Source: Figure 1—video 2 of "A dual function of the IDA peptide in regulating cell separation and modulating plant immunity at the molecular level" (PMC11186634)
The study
The authors treat Arabidopsis thaliana roots and flowers with the synthetic peptide mIDA, which acts through the receptors HAE and HSL2, and follow calcium, reactive oxygen species and defence genes. They compare it with flg22, a bacterial flagellin peptide sensed by the receptor FLS2.

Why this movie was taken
It is the flg22 comparison for the mIDA root movie. A 10-day-old wild-type (Col-0) root expresses R-GECO1, a cytosolic calcium sensor that fluoresces more when calcium rises. Confocal imaging, 20x objective, one frame every 5 s, about 25 min in total. Single panel, root tip pointing right. Colour shows normalized fluorescence (∆F/F) after background subtraction and blurring: dark blue is low, then cyan, yellow and red, with white highest. The printed clock is hh:mm:ss; the label reads "Medium" before treatment and "1 µM FLG22" after it. Peptide solution is added to the chamber in an equal volume. The exact time of addition is not given in the caption. No scale bar is visible in the first and last frames.

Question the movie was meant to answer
Does cytosolic calcium in the root tip change after flg22 is added, and if so when, where and in what pattern?

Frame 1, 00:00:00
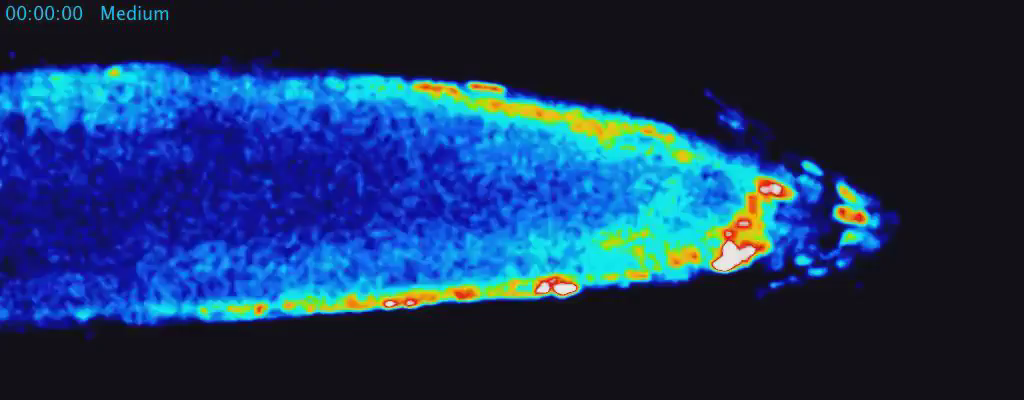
The root tip is in its resting state, before any flg22 signal, and the clock label still reads "Medium". Behind the root cap, the meristem produces new cells that go on to elongate toward the shoot, while the lateral root cap and epidermis form the surface that first meets microbes. Resting plant cells keep cytosolic calcium near 100 nM by pumping it into the wall, vacuole and ER, so opening channels gives a rapid rise, which R-GECO1 reports. In other work, flg22 binding brings FLS2 together with its co-receptor BAK1, and downstream kinases activate calcium channels and the oxidase RBOHD. The experiment asks which root cells do this, when, and whether the rise spreads or repeats as waves.

R-GECO1 signal is already uneven: it is strongest in the outer layers flanking the meristem and in a few cells at the cap, and low in inner tissue farther shootward, where the close-up shows only a slightly stronger surface layer. The scattered cells at the extreme tip are probably cap cells, some being shed. The brightest cells may have high calcium from local stress or touch, but stronger reporter expression or shallower position could look the same, so one frame cannot establish a calcium gradient. Changes from this baseline will be the informative part.

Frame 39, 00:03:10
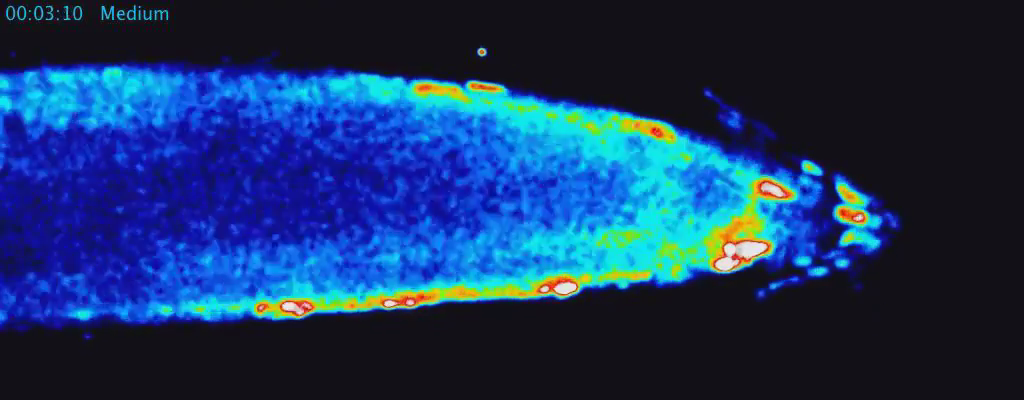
The root is still in plain medium, and single surface cells are producing brief calcium rises of their own while the tissue as a whole stays at rest. On one flank of the meristem, R-GECO1 peaks at one spot near 1:05, then at another closer to the tip by 1:35. On the opposite flank, a shootward spot rises at 1:35 and fades, and a different one nearer the tip is strong at 3:10. Neighbouring cells and inner tissue hold steady, which argues against focus drift and for local channel opening followed by pumping calcium back out. Growth strain or handling is a probable trigger.

No wave connects these spots, and the first flank's surface band weakens overall, so the root is not building toward a coordinated response. The cap and flank cells that stay bright throughout remain ambiguous: stressed, dying or strongly expressing. An flg22 response must therefore exceed this scattered activity, by recruiting many cells together or spreading in order.

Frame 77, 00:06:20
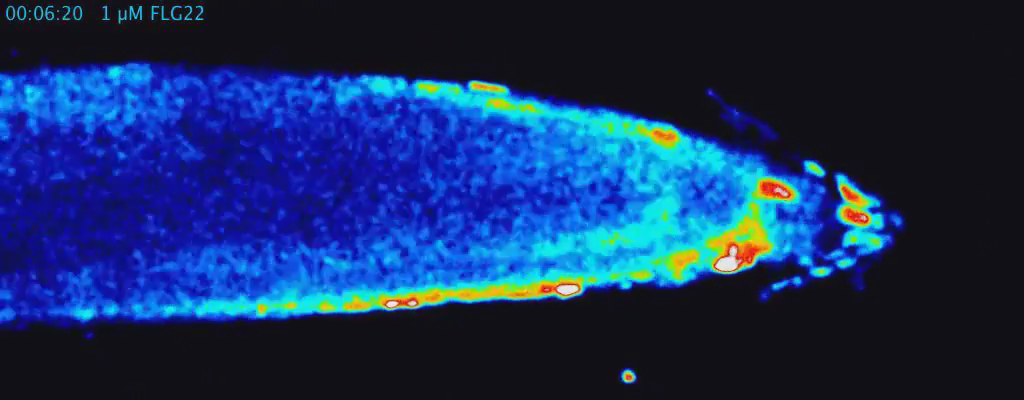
The root has now met flg22, with the label switching at 5:00, but its cells show no coordinated calcium rise by 6:20. R-GECO1 drops in one step as the label changes, by about a fifth in the shootward surface of one flank and only slightly in inner tissue. So sudden and lopsided a loss fits a small focus shift from adding the liquid better than falling calcium, and it is too abrupt for bleaching. No touch-like wave follows, at 5 s resolution.

The flank spot that was strong at 3:10 pulsed again near 3:50 and had faded by 4:15, in plain medium, as expected if pumps were clearing local calcium pulses. A spot farther shootward on that flank does the same around 4:55. The bright cluster beside the cap was also shrinking before treatment.

At least 80 seconds of silence probably includes peptide mixing and diffusion to the cells, then FLS2–BAK1 assembly and channel activation. In other work, the lag to the first flg22 peak in leaf epidermal peels was long and variable, about 9 min on average (PMC8712724), and FLS2 promoter activity was undetectable in the root meristem (PMC4246182), so this silence does not yet mean the root is unresponsive.

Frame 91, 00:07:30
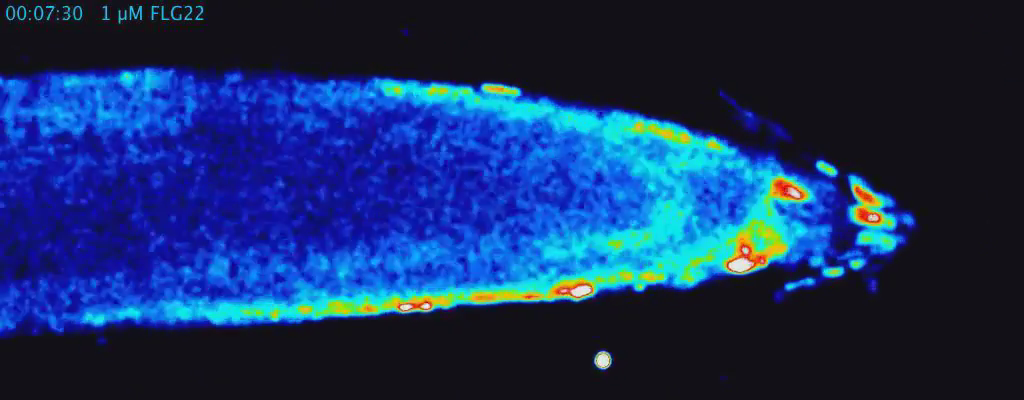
The root still gives no coordinated calcium response 2 min 30 s after the label changed. Its inner meristem and shootward tissue stay low, and no front crosses them. The only clear changes are in individual surface cells: a strong spot on one flank of the meristem fades within about 30 s, as pumping out a local pulse would produce, and a spot nearer the cap on the other flank flashes around 6:30–6:40. Both resemble the activity seen in plain medium, so neither needs flg22.

On the opposite flank, the shootward surface layer is faintly stronger at 7:30, by about 5%. This barely exceeds the flicker, and the whole root slides tipward between about 6:35 and 7:25, by about a twentieth of its width. It was still before that and stops again, which is slippage in the chamber rather than steady elongation. The slide could press or bend cells, so a touch response remains possible in the next minute.

The lengthening silence argues against an immediate response here. Slow mixing, or sparse FLS2 in young cells, probably accounts for it. In other work, root FLS2 promoter activity begins in the differentiation zone, inside the endodermis (PMC4246182), so older cells might be expected to respond first.

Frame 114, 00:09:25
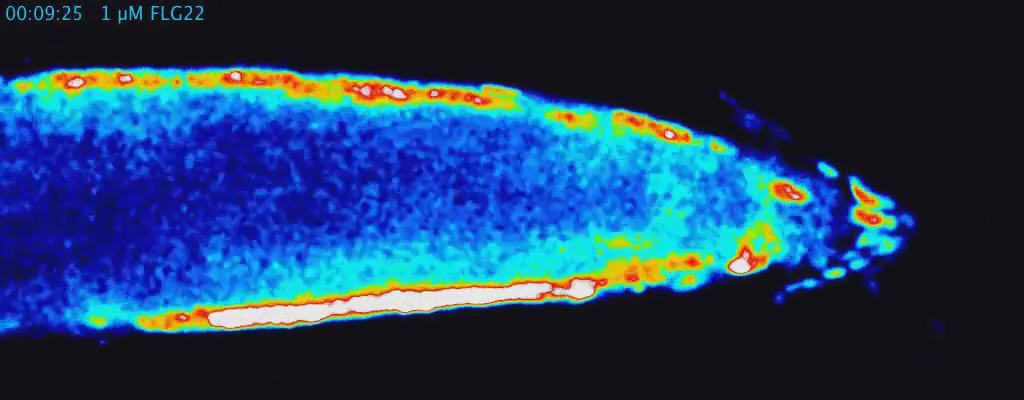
The root now mounts its coordinated calcium response, starting about 3 minutes after the label changed to flg22. On one flank, R-GECO1 rises from 8:00–8:10 around sites that were already active, and the rise spreads mainly shootward until a long, continuous stretch of surface cells is at the top of the scale by 9:25. On the other flank, two separate patches begin together at about 8:20–8:30, one beside the meristem and one farther shootward, and merge by 9:05. A third stretch near the cap brightens from about 8:45. Calcium stays high throughout, so entry is outpacing pumping.

The separate patches suggest that cells reach threshold at different times through their own FLS2–BAK1, although ROS or calcium relay between neighbours may help extend the rise. The stronger flank perhaps met more peptide. The root's slide ended only about 35 s before the first rise, so movement could have contributed, though a touch response would be expected sooner. Deep tissue and most cap cells stay near baseline; the modest increase beneath the stronger flank may be blurred surface light.

My prediction that older cells would respond first was too simple: surface cells flanking the meristem lead on one side, and on the other the older patch starts with them. Since meristem FLS2 is scarce in promoter studies, these cells either need little receptor or receive a relayed signal.

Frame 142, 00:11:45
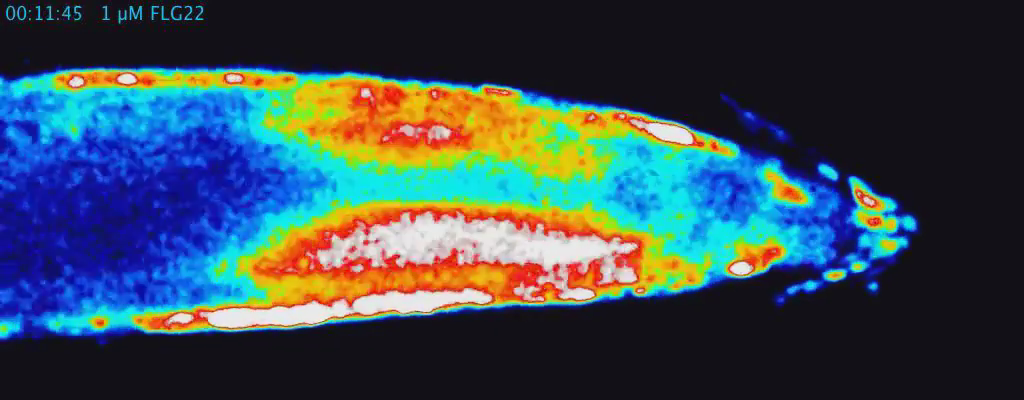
The root's calcium response now moves inward, from the surface into the deeper cell layers, after nearly 2 minutes confined to the surface on one flank and more than 2 on the other. On the stronger flank, R-GECO1 rises beneath the surface from about 10:05 and reaches the top of the scale by 10:35. By 11:20, its peak has separated from the surface and the layer behind it is falling, so cells there are probably closing channels and pumping calcium out. The opposite flank repeats this from about 11:00, with an inner peak by 11:45. The central tissue between them rises only modestly, so two fronts are converging rather than one crossing the root.

This detached peak shows real activity in inner cells, so the blur I suggested at 9:25 cannot explain the inward spread. Once under way, the front on the stronger flank does not slow with depth. Peptide diffusing through the walls should slow, so a ROS–calcium relay between cells looks more likely, though diffusion may set the long pause at the surface.

The inner response favours tissue beside and just shootward of the meristem, while the tip interior and farther shootward core stay low. On the opposite flank, surface cells near the cap reach the top of the scale by about 10:05 and stay there without sending a matching front inward. Parts of the surface remain high, so those cells recover more slowly or are stressed.

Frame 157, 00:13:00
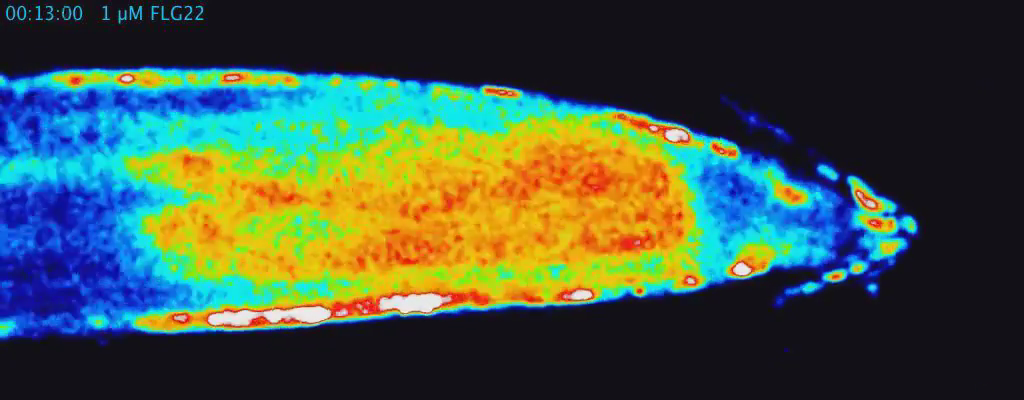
The two calcium fronts meet in the root's centre, and the response then turns along the root axis while it starts to recover. R-GECO1 fills the gap between the flanks by 12:20, and the highest values shift toward the midline and tipward end by 12:35. By 13:00 nothing inside is at the top of the scale, and the outer layers behind the fronts have fallen further, as expected if channels close and pumps regain control. The wave is thus passing through cells rather than leaving them all elevated.

From about 12:00, inner tissue farther shootward joins in as two lanes beside the midline, so that core was late rather than unresponsive. The lanes advance through 13:00 about two to three times as fast as the fronts moved inward, while tissue between them and the surface stays lower. This favours relay along inner cell files, probably in or near the stele, over peptide diffusing straight inward, though differing sensitivity could contribute.

Tipward, the wave stops at a sharp edge and the cap interior stays flat. In the same study's ATP-treated root, this zone also rises only modestly while the meristem saturates. The edge is therefore probably a general feature of these root tips, from weak coupling, low responsiveness or little visible sensor, rather than a lack of FLS2 alone. Some surface cells remain high, apart from this wave.

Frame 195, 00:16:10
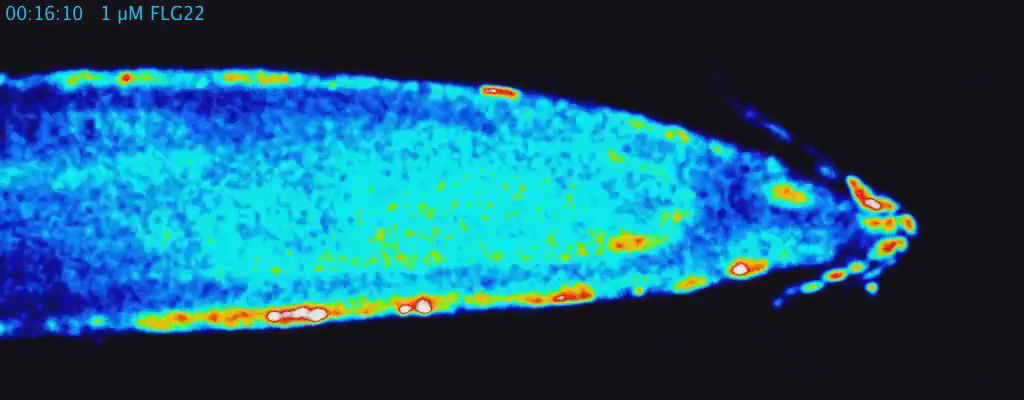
The root is now recovering, after its calcium wave made a last run shootward along the inner tissue. By 13:30 the two lanes extend to the shootward limit of view, one ahead of and stronger than the other, and by 14:05 the core between them has filled in. R-GECO1 reaches only modest levels there and then fades, so the relay probably weakens with distance, or older inner cells respond less. The outer tissue beside these lanes stays low, which still fits spread along inner files.

The meristem interior drops quickest over the first minute, then more slowly to 16:10, with no second wave. Calcium pumps are probably outpacing entry as channels close; bleaching alone would not produce such uneven decline. Recovery lags on the side nearer the brightest surface cells, and a small inner patch near the tipward boundary stays raised.

Those surface cells also decline, but far less completely, so some are recovering slowly while others may be stressed. The cap interior stays low, so the tipward boundary has held.

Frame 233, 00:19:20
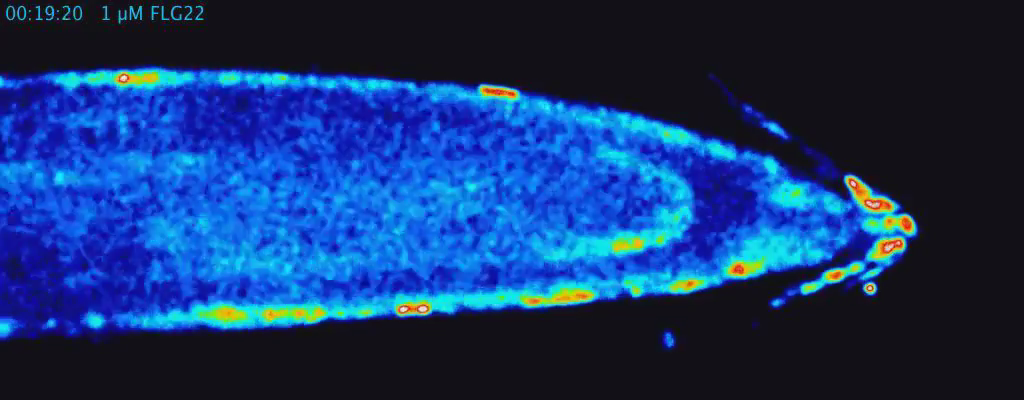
The root's inner tissue is approaching its low resting signal about 14 minutes after flg22 arrived, with no second wave. R-GECO1 declines steadily: the outer layers have already regained their pre-flg22 level, the meristem core is about a fifth above it, and the shootward lanes thin to faint remnants that are still higher than before. Calcium entry must be waning as pumps restore the gradient. In other work, FLS2 is internalised after flg22 binding, but its endosomes in leaves were counted about an hour after treatment (PMC3873229), so channel closure and calcium pumps probably matter more here. The peptide itself may also be fading, since an apoplastic protease can cleave flg22 (PMC11608315).

As the meristem dims, a curved rim stands out where the wave stopped, and the small raised patch lies within it. Both are already near the level they had before flg22, and the rim can be traced from the first frame. This probably marks a standing feature of the meristem–cap boundary, such as stronger reporter expression, rather than slow recovery.

The strongest surface cells also decline, but several remain high, and one shootward spot brightens slightly. The bright cluster beside the cap drops out of the top of the scale, while some cells at the extreme tip continue a gradual rise that began around the time of the wave. Local stress or death, a slow response to flg22 or a focus change could explain that rise.

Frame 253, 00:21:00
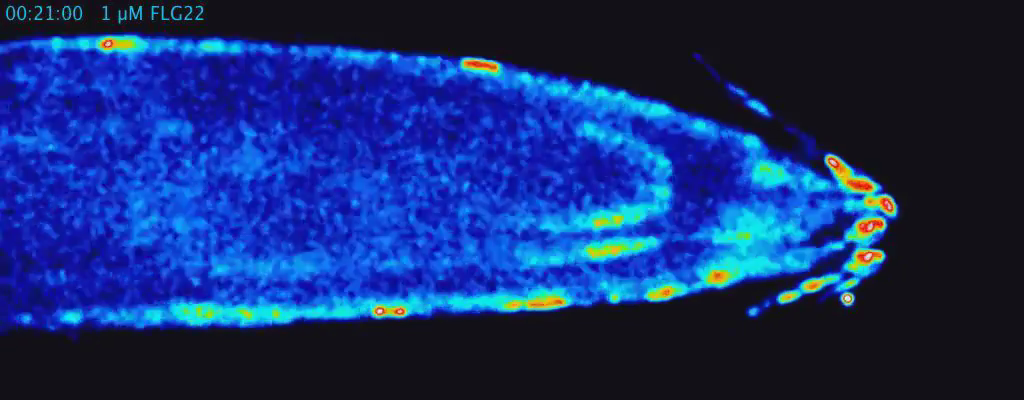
The root's inner tissue is settling to rest about 16 minutes after flg22 arrived, still without a second wave. From 19:20 to 20:45, R-GECO1 in the meristem core falls back to its pre-flg22 level, while the shootward lanes decline but stay above theirs. Calcium pumping has therefore caught up with entry in the core and is still catching up farther shootward, where the wave arrived last. If the peptide is still present, the missing repeat suggests the cells are temporarily desensitised.

The curved rim at the meristem–cap boundary and its raised patch scarcely decline while the core beside them dims, which again fits a standing feature such as strong reporter expression. The second patch at 21:00 is not a new response: the root jumped during the scan, so the same patch and a cap cell were recorded twice.

A shootward surface cell dims by 19:55 and brightens again by 20:45 without recruiting neighbours. It resembles the local activity in plain medium, so the slight brightening I noted there at 19:20 is better read as flicker. Extreme-tip cells stay high, still consistent with stress or death.

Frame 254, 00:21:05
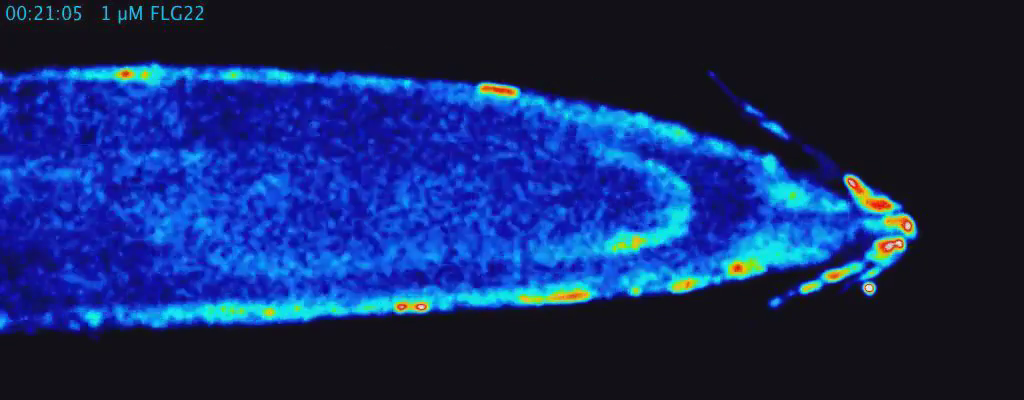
The root's calcium state has not visibly changed in these 5 s. The meristem core, shootward inner tissue and cap interior stay low, with no new front. The root itself has sprung back almost exactly to where it lay before 21:00, with the tip in place and only the shootward end left slightly offset. A jolt and rebound this fast is not growth and probably reflects a bump to the chamber or stage.

The single raised R-GECO1 patch now on the curved rim confirms that its double at 21:00 was the same cells recorded twice during the shift.

The shootward surface cell loses its brightest point, and a surface stretch on the other flank dims at the same time. Since the shootward end is the part that stayed offset, a small change in focal plane explains both better than calcium being pumped out. The faint inner lane near it is within the existing flicker. In other work, bending or touch raises root calcium within seconds to tens of seconds, so any rise soon after this could be mechanical rather than a second flg22 wave. None is evident yet.

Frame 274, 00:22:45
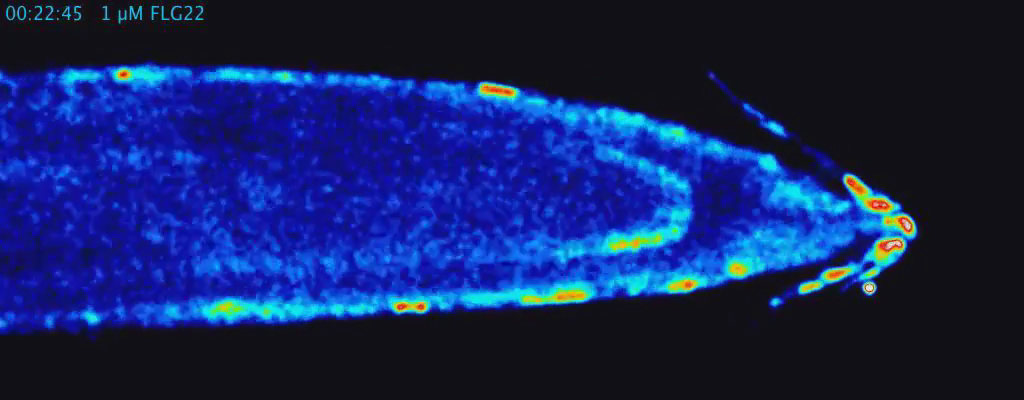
The root's inner cells are at or near rest about 17.5 minutes after flg22 arrived, and no second wave appears. R-GECO1 still declines gently, leaving only patchy remnants of the lanes. In the shootward inner tissue this is still recovery, with pumping slightly exceeding calcium entry. The meristem core, however, is now below its level before flg22, and the cap interior, which barely joined the wave, has fallen even further. Bleaching or a slow focus change therefore probably contributes to the late fading. The root also makes no coordinated rise in the 100 s after it was jolted and sprang back, so the jolt probably strained its cells too little or too briefly to trigger a touch response.

At the meristem–cap boundary, the raised patch holds at its pre-flg22 level while the core beside it dims, giving further weight to a standing difference such as reporter expression.

On the flank with more bright surface cells, one shootward spot strengthens slightly at 21:40, weakens and recovers by 22:45 without recruiting neighbours, while a spot beside the cap weakens. This again resembles the local activity seen in plain medium. Extreme-tip cells remain high.

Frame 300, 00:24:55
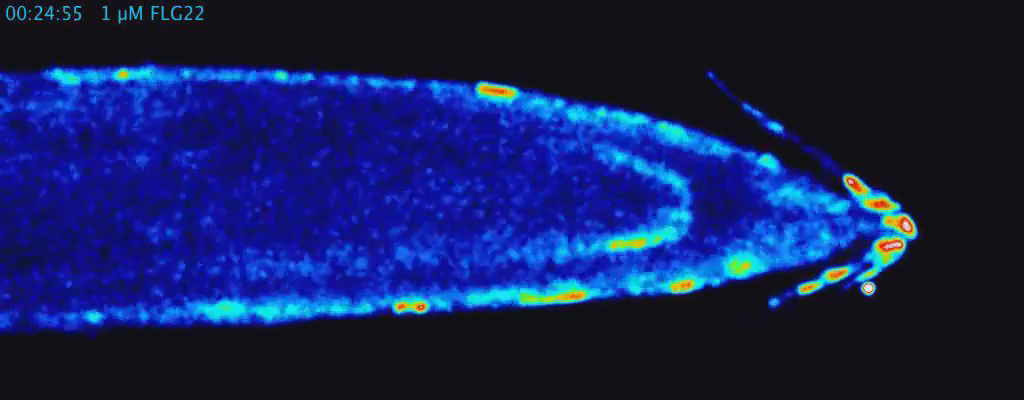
The root ends the recording at rest about 20 minutes after flg22 arrived, having made one coordinated calcium wave without a repeat. The shootward inner tissue is the last to regain its pre-flg22 R-GECO1 level, at about 23:40, as the lane remnants break into faint patches. Pumping and calcium entry are probably balanced again. The meristem core and cap interior end well below where they began, which points to bleaching or a slow focus change rather than calcium below rest. The missing second wave fits temporary desensitisation or loss of active peptide, and without a fresh dose of flg22 the movie cannot separate them.

Surface cells keep signalling individually. The shootward spot on the flank with more bright cells fades by 23:30, a nearby spot appears at 24:10 and is gone by 24:35, and the opposite flank flickers similarly at 23:50. None recruits its neighbours, so these cells can again raise and clear calcium locally, much as they did in plain medium.

The raised patch on the meristem–cap rim ends at the level it had in the first minute, so the wave left no lasting rise there and a standing difference in reporter expression is the likelier cause. Some extreme-tip cells end brighter than they began, with sustained calcium, damage and focus change still unresolved.

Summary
Root cells keep cytosolic calcium low with pumps. In other work, flg22 binding to FLS2–BAK1 opens calcium channels; R-GECO1 reports the resulting rise. In plain medium, this root produced only brief, isolated surface pulses. The flg22 label appeared at 5:00, and the tissue stayed quiet until about 8:00. Surface cells flanking the meristem then responded, first on one side and from 8:20–8:30 on the other, where separate patches merged by 9:05. The rise stayed at the surface for about 2 minutes. From about 10:05, calcium rose in deeper layers while the layers behind began to recover. The two fronts met centrally by 12:20, and from about 12:00 the rise extended shootward along two inner lanes, two to three times faster than it had moved inward, weakening by 14:05. It stopped tipward at the meristem–cap boundary. The meristem core regained its pre-flg22 signal by about 20:25 and the shootward core by about 23:40, as pumping overtook entry, with no second wave by 24:55. Later dimming below the starting level is probably bleaching or focus change. Isolated surface flicker continued. The inward front did not slow with depth, which favours a calcium–ROS relay over peptide diffusion without proving it.

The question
Yes: after flg22, cytosolic calcium rises as one transient wave. It begins about 3 minutes after the label changes, in surface cells flanking the meristem, moves inward from both sides, and then runs shootward through inner tissue, largely sparing the cap interior. The 7:30 frame shows the silence, 9:25 the surface onset, 10:35–13:00 the inward and axial spread, and 21:00–24:55 the recovery. The movie answers when, where and in what pattern clearly for this root. It answers cause only partly: the delay argues against touch from adding liquid, but the root also slid tipward from about 6:35 to 7:25, ending about 35 s before the first rise. There is no mock addition or *fls2* mutant in this movie, and the exact arrival of peptide at the cells is unknown.

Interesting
1. The wave turns along inner files. The shootward lanes advance at 12:00–14:05 while tissue outside them stays low, suggesting relay through or near the stele. In the same study's ATP-treated root, calcium also starts on the flanks, fills the core and runs shootward in inner files, so the route may belong to the tissue rather than to flg22. FLS2 promoter activity was not seen in the meristem in other work (PMC4246182), which makes relay into poorly equipped cells plausible. Local flg22 application, *rbohD* mutants and blocked plasmodesmata could separate relay from peptide diffusion.

2. The response has a sharp tipward boundary. The cap interior stays flat beside a strongly responding meristem at 13:00. The same zone stays dark in the study's mIDA-treated root and rises only modestly with ATP, so missing FLS2 is unlikely to be the whole reason; low sensor, low responsiveness or weak coupling could do it. The curved rim there is traceable from the first frame, is also bright before treatment in the mIDA-treated root, and its raised patch ends at its starting level, which favours reporter expression over slow recovery. A ratiometric sensor would decide.

3. The root responds once. The cells may be desensitised, or the peptide may be cleaved, as an apoplastic protease does in other work (PMC11608315). FLS2 endosomes were counted about an hour after flg22 in leaves (PMC3873229), so receptor uptake alone may be too slow to end this wave. This is tentative for one root over 25 minutes. A second flg22 dose, compared with mIDA or another elicitor, could distinguish FLS2 desensitisation from general calcium refractoriness.

